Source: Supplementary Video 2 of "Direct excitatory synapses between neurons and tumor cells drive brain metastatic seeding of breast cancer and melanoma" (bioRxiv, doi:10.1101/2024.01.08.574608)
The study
The authors film human breast cancer and melanoma cells that have reached the brains of living mice, and test whether neurons and these tumour cells communicate and whether this matters for metastasis.

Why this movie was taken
It is part of the basic description of calcium in early brain metastases. Human A2058 melanoma cells were injected into the heart of immunodeficient mice and imaged in the brain through a cranial window by two-photon microscopy; the methods describe isoflurane anaesthesia for such imaging. The tumour cells express a GCaMP6 calcium sensor, brighter when calcium rises (title card and caption say GCaMP6f, methods say GCaMP6s). TRITC dye injected into the blood marks the vessel lumen and shows in the same channel, so brightness in vessels is dye, not calcium. Single panel after a title card; one channel in a purple-to-yellow colour scale, apparently brighter towards yellow (no key given). Clock in min:s, reading 11:16 at the end; frame interval not stated. Scale bar 20 µm.

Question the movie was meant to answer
Does the calcium signal in the tumour cells change over the recording, and if so when, where and how?

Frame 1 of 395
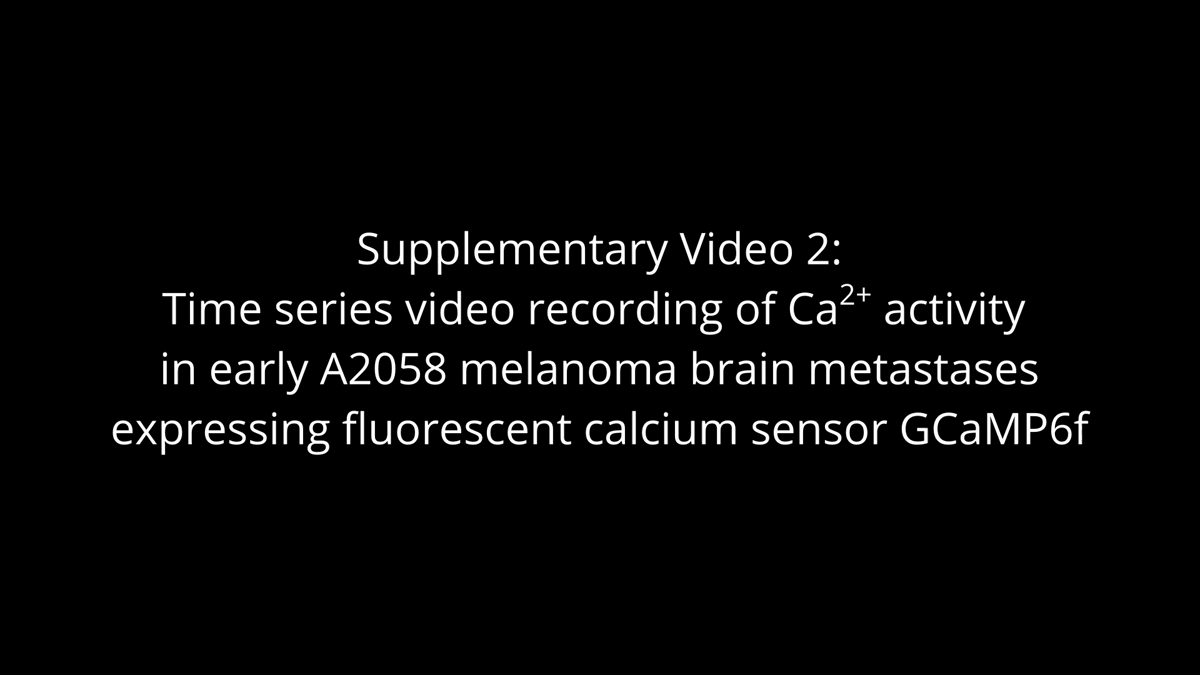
The system is a human melanoma that has just begun to colonise a living mouse brain. A2058 cells injected into the heart travel in arterial blood and lodge in brain capillaries; in other brain-metastasis models, the survivors cross the vessel wall and then grow pressed against its outer surface, among astrocyte endfeet, microglia and neuronal processes. Each tumour cell carries GCaMP6, which brightens when calcium binds its calmodulin domain. Resting cells hold cytosolic calcium near 100 nM by pumping it out or into the endoplasmic reticulum. Calcium can rise when receptors for ATP, glutamate or other ligands trigger IP3-driven release from that store, or when plasma-membrane channels open, and such rises can influence motility, survival and division.

The recording asks whether early metastatic cells show such rises in the brain, in which cells, and whether they come singly, repeatedly or together. Calcium alone will not reveal whether neurons cause them, and isoflurane probably dampens neuronal input. Dye in the plasma shares the channel, so a steady glowing tube would be vessel lumen rather than an active cell.

This frame is only the title card, naming early A2058 metastases and GCaMP6f; no cell is visible, so their starting calcium state is still unknown.

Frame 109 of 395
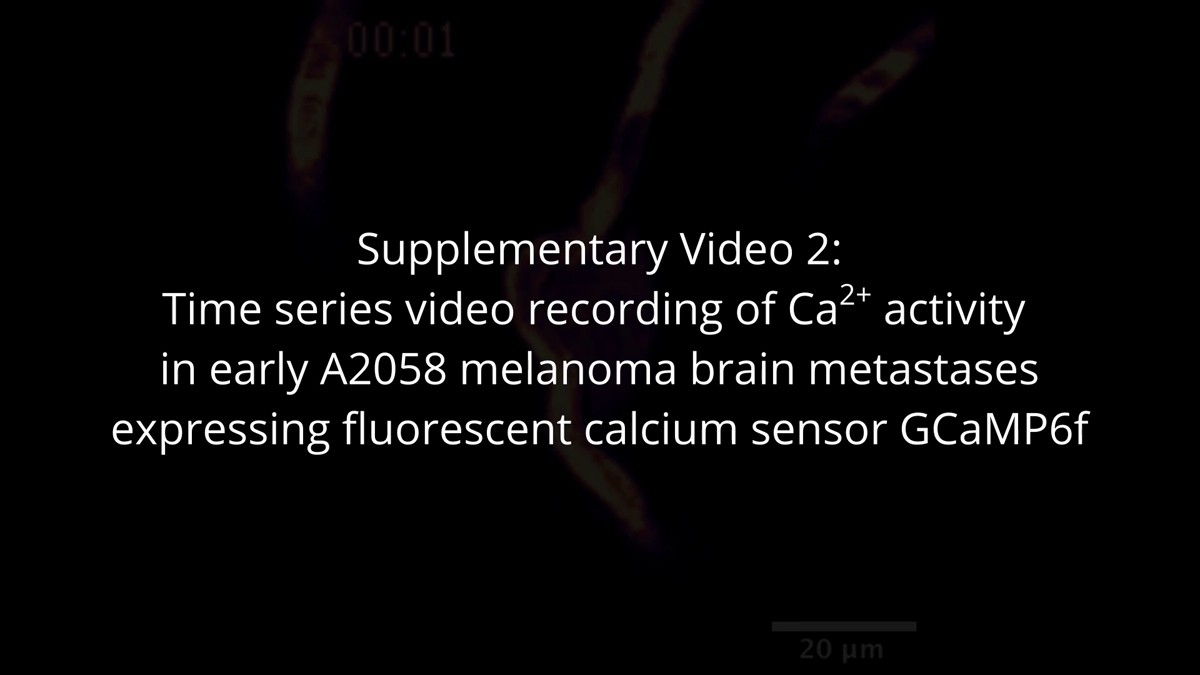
The capillary bed that hosts the metastasis comes into view at clock 00:01. The plasma dye outlines slender, winding tubes about 5 µm wide, the calibre of brain capillaries, where a melanoma cell larger than the lumen would be expected to lodge. Dark bands crossing the dye in the outer segments are probably red blood cells, which exclude it; they suggest that blood is reaching these vessels, though one moment cannot prove flow.

The central capillary bows around a very faint body lying in the hollow of its bend. This is probably a tumour cell pressed against the vessel, with dim GCaMP6 consistent with low resting calcium, but the overlying title makes both its identity and its brightness uncertain. The movie is still fading in from the title card, so the emerging light is not a calcium rise, and this frame cannot yet serve as a baseline.

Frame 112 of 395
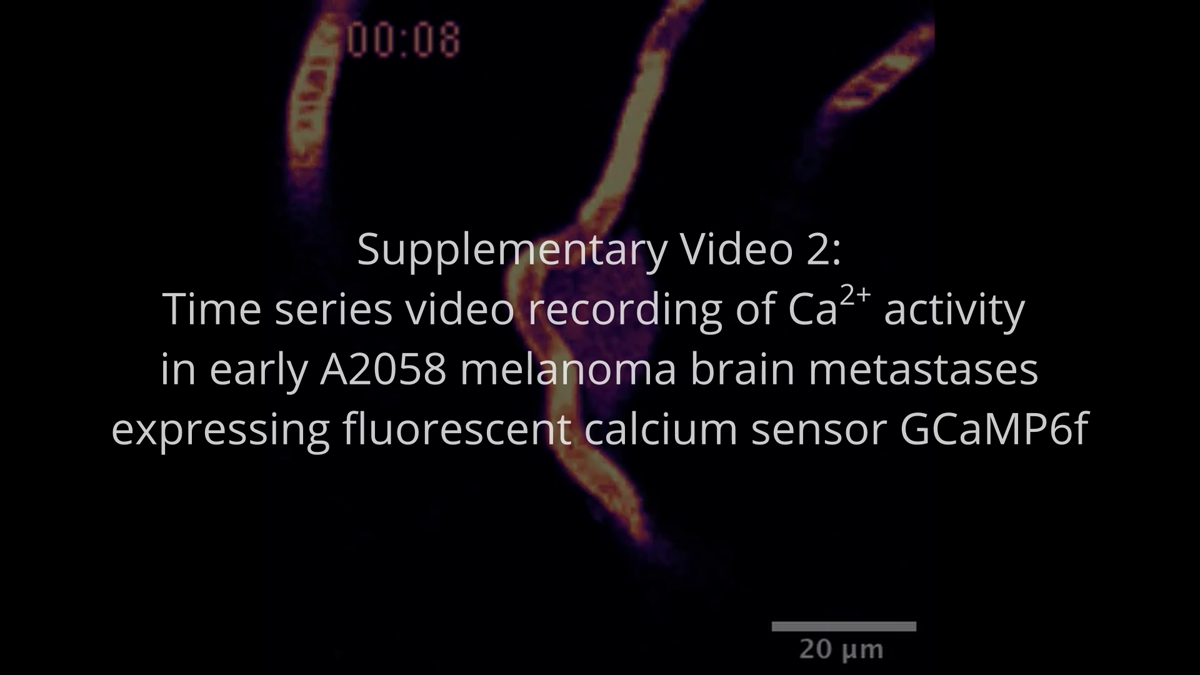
Blood is flowing through the capillary that hosts the metastasis. Between 00:01 and 00:08, the dark gaps in its plasma dye change place at every time point, as expected when red cells pass singly or in short trains. With 2–3 s between images, typical capillary flow would replace the whole column of red cells, so neither direction nor speed can be read. This strengthens the earlier inference of flow and shows that the lumen is not plugged.

The body in the bend is now clearer: about 15 by 25 µm, far wider than the lumen and lying against its outer side. This fits a melanoma cell that has left the vessel and sits on its wall, probably nourished by the blood passing alongside, although one optical plane cannot prove complete exit.

Its GCaMP6 signal is dim and fairly even, consistent with low resting calcium. The apparent brightening follows the fade-in shared by the vessels and scale bar, so no calcium rise can be claimed.

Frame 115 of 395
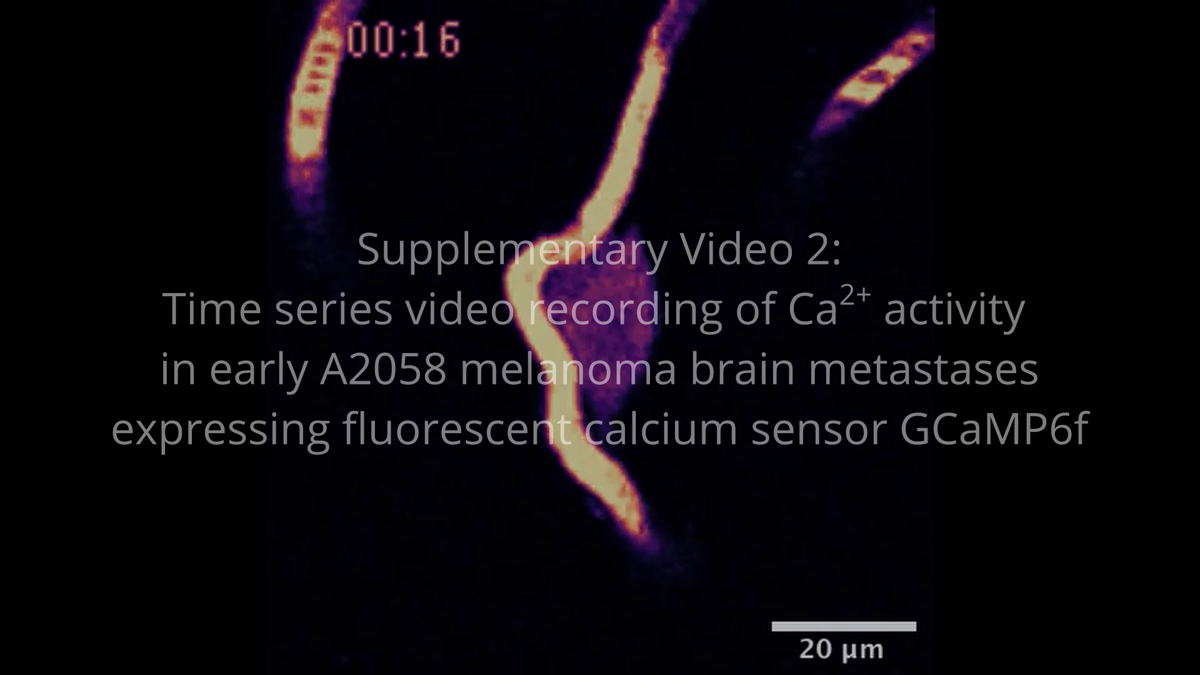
Red-cell supply to the host capillary is swinging widely, while the melanoma cell beside it stays quiet. The lumen is crowded with red cells at 00:08 and 00:13, but at 00:10 much of it, and at 00:16 nearly its whole visible length, about 70 µm, holds plasma with few or no red cells. The neighbouring capillaries still carry closely spaced red cells at 00:16. This probably reflects uneven sharing of red cells at upstream branch points, common in brain capillaries; whether the tumour cell's bulk adds to it cannot be judged here. Such gaps would briefly cut oxygen delivery. In awake mouse cortex, even capillary stalls of a few seconds lower oxygen in the vessel and probably beside it, with less hypoxia under isoflurane (PMC12340613), so a short dip near the tumour cell is possible but not reported by this movie.

The tumour cell's GCaMP6 remains dim and even, with no local flash or spreading wave. It does not follow the large swings in vessel brightness, so little dye signal seems to leak into it. Its gradual gain still matches the fade-in, and calcium appears to be at rest.

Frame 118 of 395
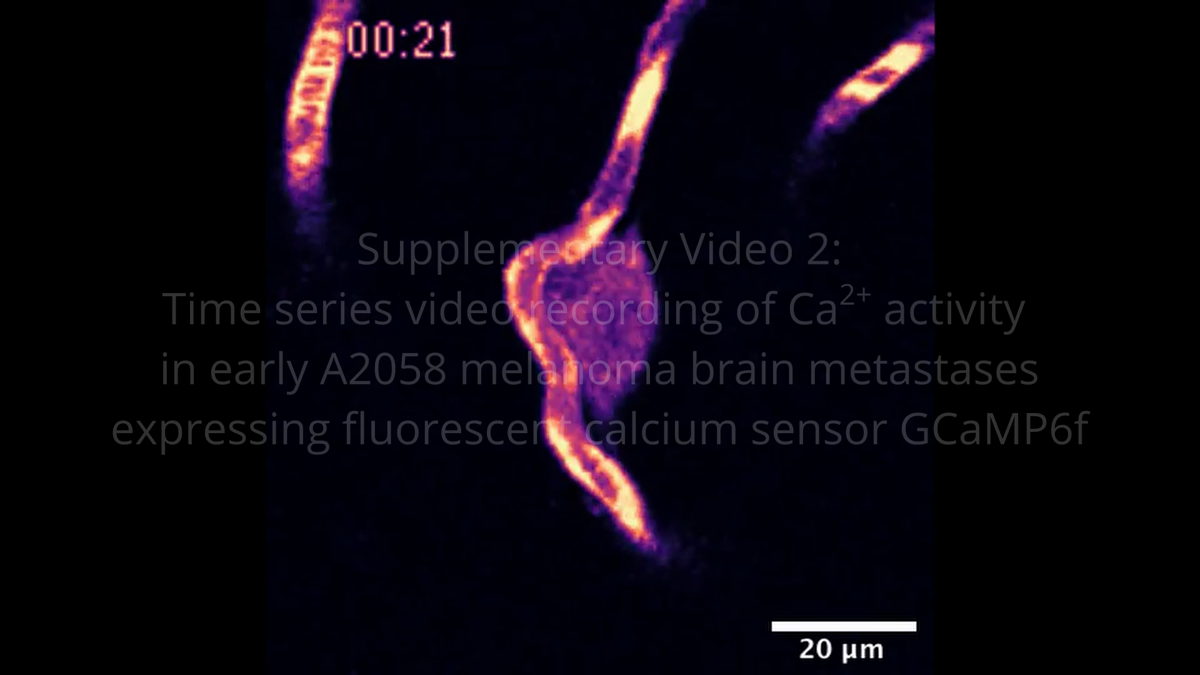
Red cells are back in the host capillary by 00:17, so the long plasma gap at 00:16 lasted no more than a few seconds, and any dip in oxygen at the melanoma cell should have been brief. Delivery stays intermittent: at 00:19 plasma again fills most of the bend, and by 00:21 red cells run along its centre, leaving thin, bright sleeves of plasma along both walls. In other capillaries, red cells deform and are pushed toward the axis in this way, while a cell-poor layer lubricates the wall. Their passage through the curve shows that the tumour cell bends the vessel, or has settled into an existing bend, without blocking it.

The melanoma cell keeps its outline and stays dim. Its slight gain still follows the fade-in, with no flash or wave, so calcium remains near rest. A somewhat darker patch beside the vessel persists across these images; it may be the nucleus, if this sensor is largely excluded from it.

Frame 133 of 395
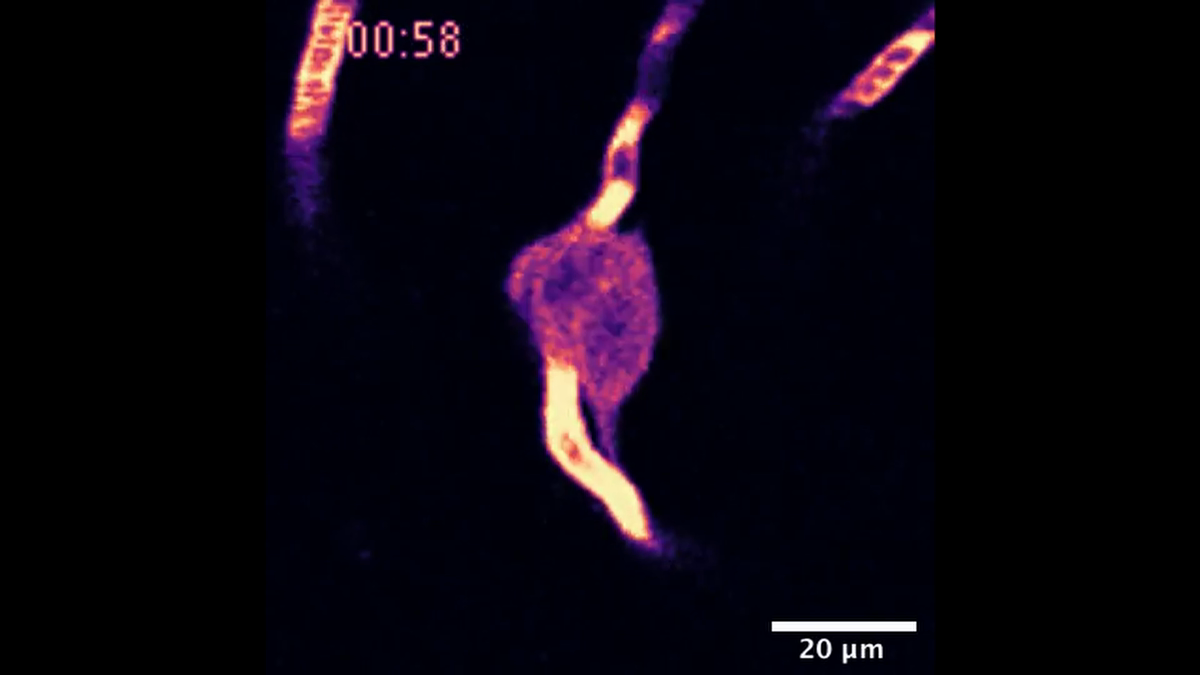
Blood keeps moving through the host capillary, while in the last image the bend beside the melanoma cell loses its plasma signal. Plasma fills the bend at 00:30, is partly displaced at 00:40, returns at 00:41, thins to a crescent at 00:46, returns at 00:48–00:51 and thins again at 00:52. Red cells above the bend also rearrange between images, so there is no sustained stall.

At 00:58 material as dim and grainy as the tumour cell spans the bend, with plasma ending abruptly on both sides. One outer capillary is visibly shorter in the same image and a thin process appears at the tumour cell's lower pole. The focal plane has therefore probably shifted slightly, into tumour cytoplasm that overlaps the capillary above or below. A passing leukocyte or packed red cells could also exclude dye, and tumour cytoplasm inside the lumen cannot be ruled out.

With the fade-in over, GCaMP6 stays low without a wave, so the larger dim area is not a calcium rise.

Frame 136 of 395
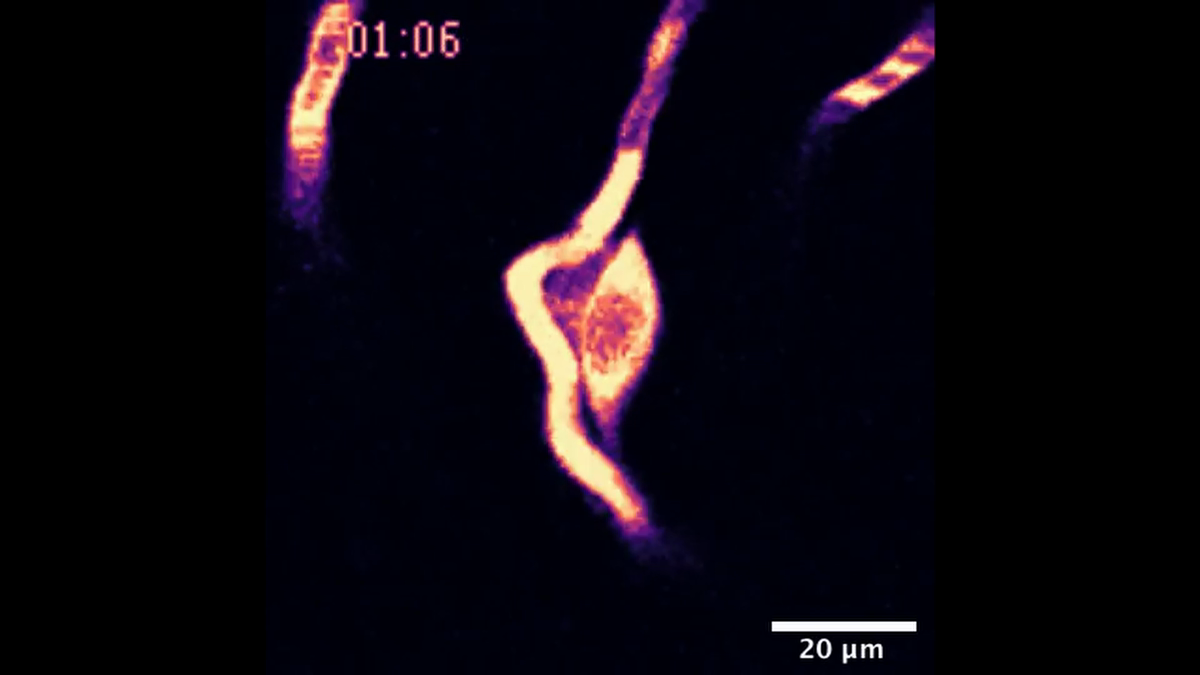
One melanoma cell has fired its first clear calcium rise, and it shows that the "single" tumour body is probably at least two cells. GCaMP6 is dim at 01:00. At 01:01 it is a little stronger in cytoplasm at both poles of a spindle-shaped cell farther from the vessel, and by 01:06 that cell is bright from pole to pole, while its partner against the capillary stays dim up to a sharp border. This is calcium rather than leaked dye, because the signal fills one cell's cytoplasm and is weaker over an oval that is probably its nucleus.

A small foot followed by a steep rise fits release from the endoplasmic reticulum that feeds on its own calcium, perhaps sustained by entry from outside. No single start site is visible, the steep phase fell in a 5 s gap, and the trigger is unknown. The sharp border argues against strong calcium spread to the neighbour so far.

Plasma fills most of the bend again by 01:00, so whatever replaced it at 00:58, a focus shift or a passing blood cell, lasted only seconds. Flow therefore need not have caused the rise.

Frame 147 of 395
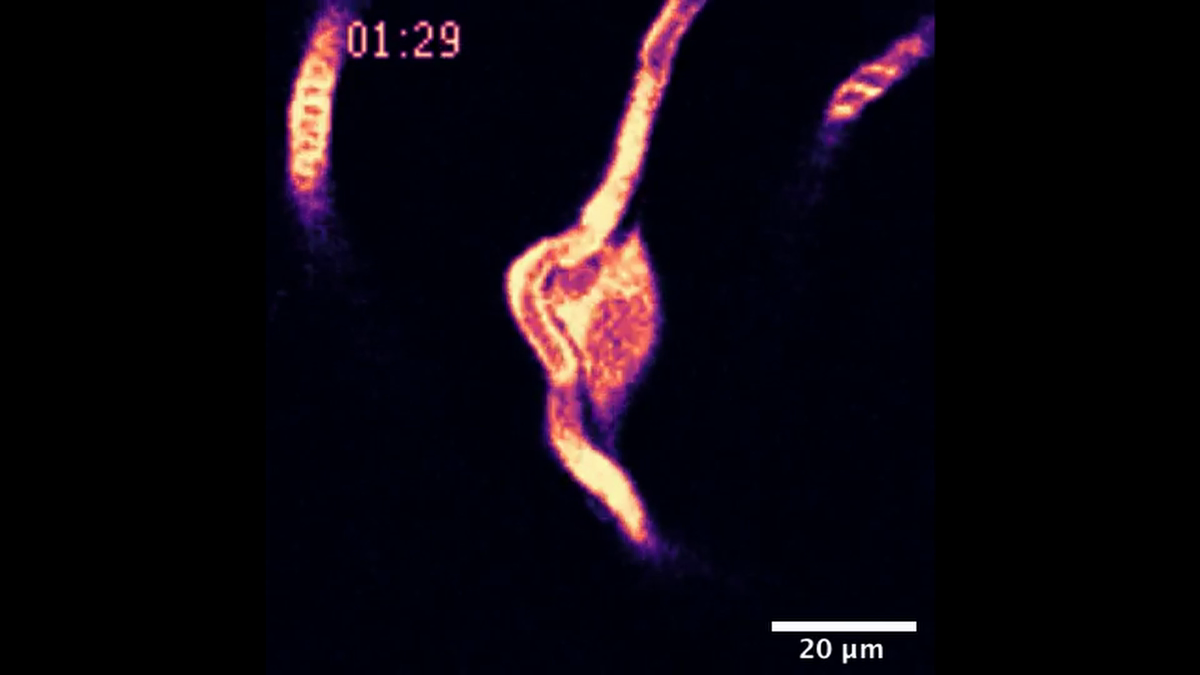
The calcium rise has become a two-cell event. At 01:09 the spindle-shaped melanoma cell is brighter still and its nuclear region is filling in, while the capillary-side partner starts to brighten where it touches that cell. By 01:15 both are near the top of the display range, so their peaks cannot be compared. A thin dark seam separates the partner from the plasma dye, so this is GCaMP6 rather than leakage.

The lag of several seconds weakens my earlier argument against spread: IP3 or calcium passing through gap junctions, or released ATP, could recruit the partner. A shared input with different delays would also fit, as would two lobes of one cell, though the early sharp border favours two cells.

The spindle cell is fading by 01:26 and dimmer at 01:29, while the partner's cytoplasm beside its darker probable nucleus remains bright. A roughly 20 s transient far outlasts GCaMP6's own decay, suggesting sustained release or entry before pumps clear the calcium. Red cells return to the bend by 01:26.

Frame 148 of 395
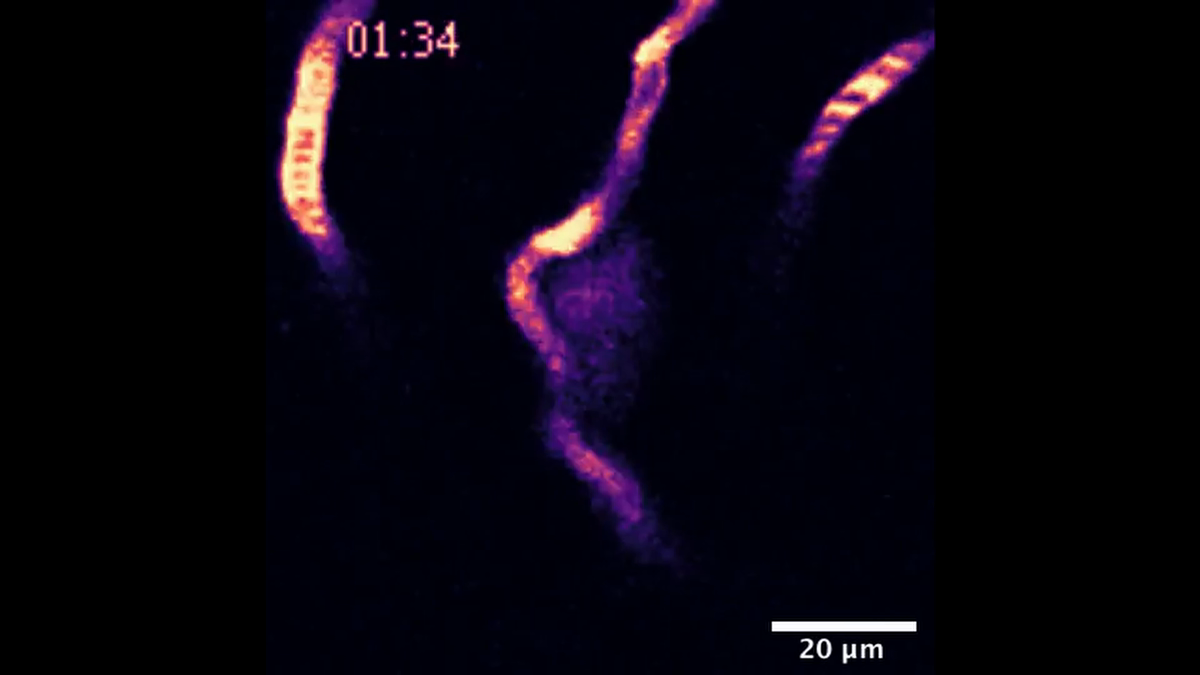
Brain motion has carried the focal plane off much of both melanoma cells, so their calcium cannot be read at this moment. At 01:29 GCaMP6 was still strong throughout the spindle cell and brighter still in the partner's cytoplasm. By 01:34 both are clearly dimmer than they were at rest before the event, which a return of calcium to rest cannot explain. In the same image the outer capillaries reach farther than before, the host capillary dims through much of its length, and the border between the cells is lost. All of this fits a displaced plane.

Calcium may well have fallen in this 5 s gap, since the spindle cell was already fading. If so, release or entry was giving way to pumps in the endoplasmic reticulum and plasma membrane. How far that went needs an image in the earlier plane.

Denser red cells may add to the dimming of the host capillary, so it says nothing about what ended the rise.

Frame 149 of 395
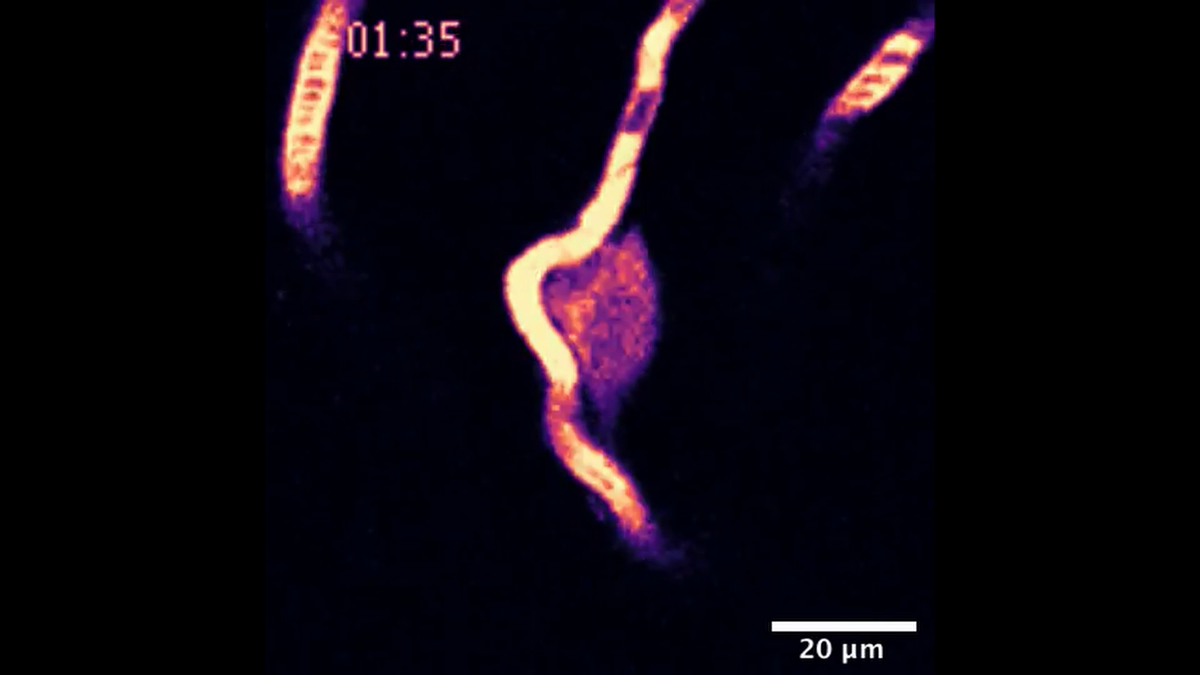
The spindle-shaped melanoma cell has cleared most of its calcium, while its capillary-side partner is still working through its own. The focal plane is back by 01:35: the outline and lower process are sharp again, and both cells can be compared with 01:29. The spindle cell has dropped steeply and is only a little above rest, with its lower pole already there. The partner's cytoplasm beside the capillary also fell but remains clearly raised around its darker probable nucleus.

The order of recovery therefore follows the order of onset. The spindle cell was raised for about 30 s and the partner for at least 25 s, so the pumps probably outran release or entry within seconds once the peak ended, leaving a weaker tail in the partner. A second rise is not needed to explain the gain since 01:34.

Plasma fills the bend almost completely, but the uneven cell signal does not match that uniform dye, arguing against leakage as its source.

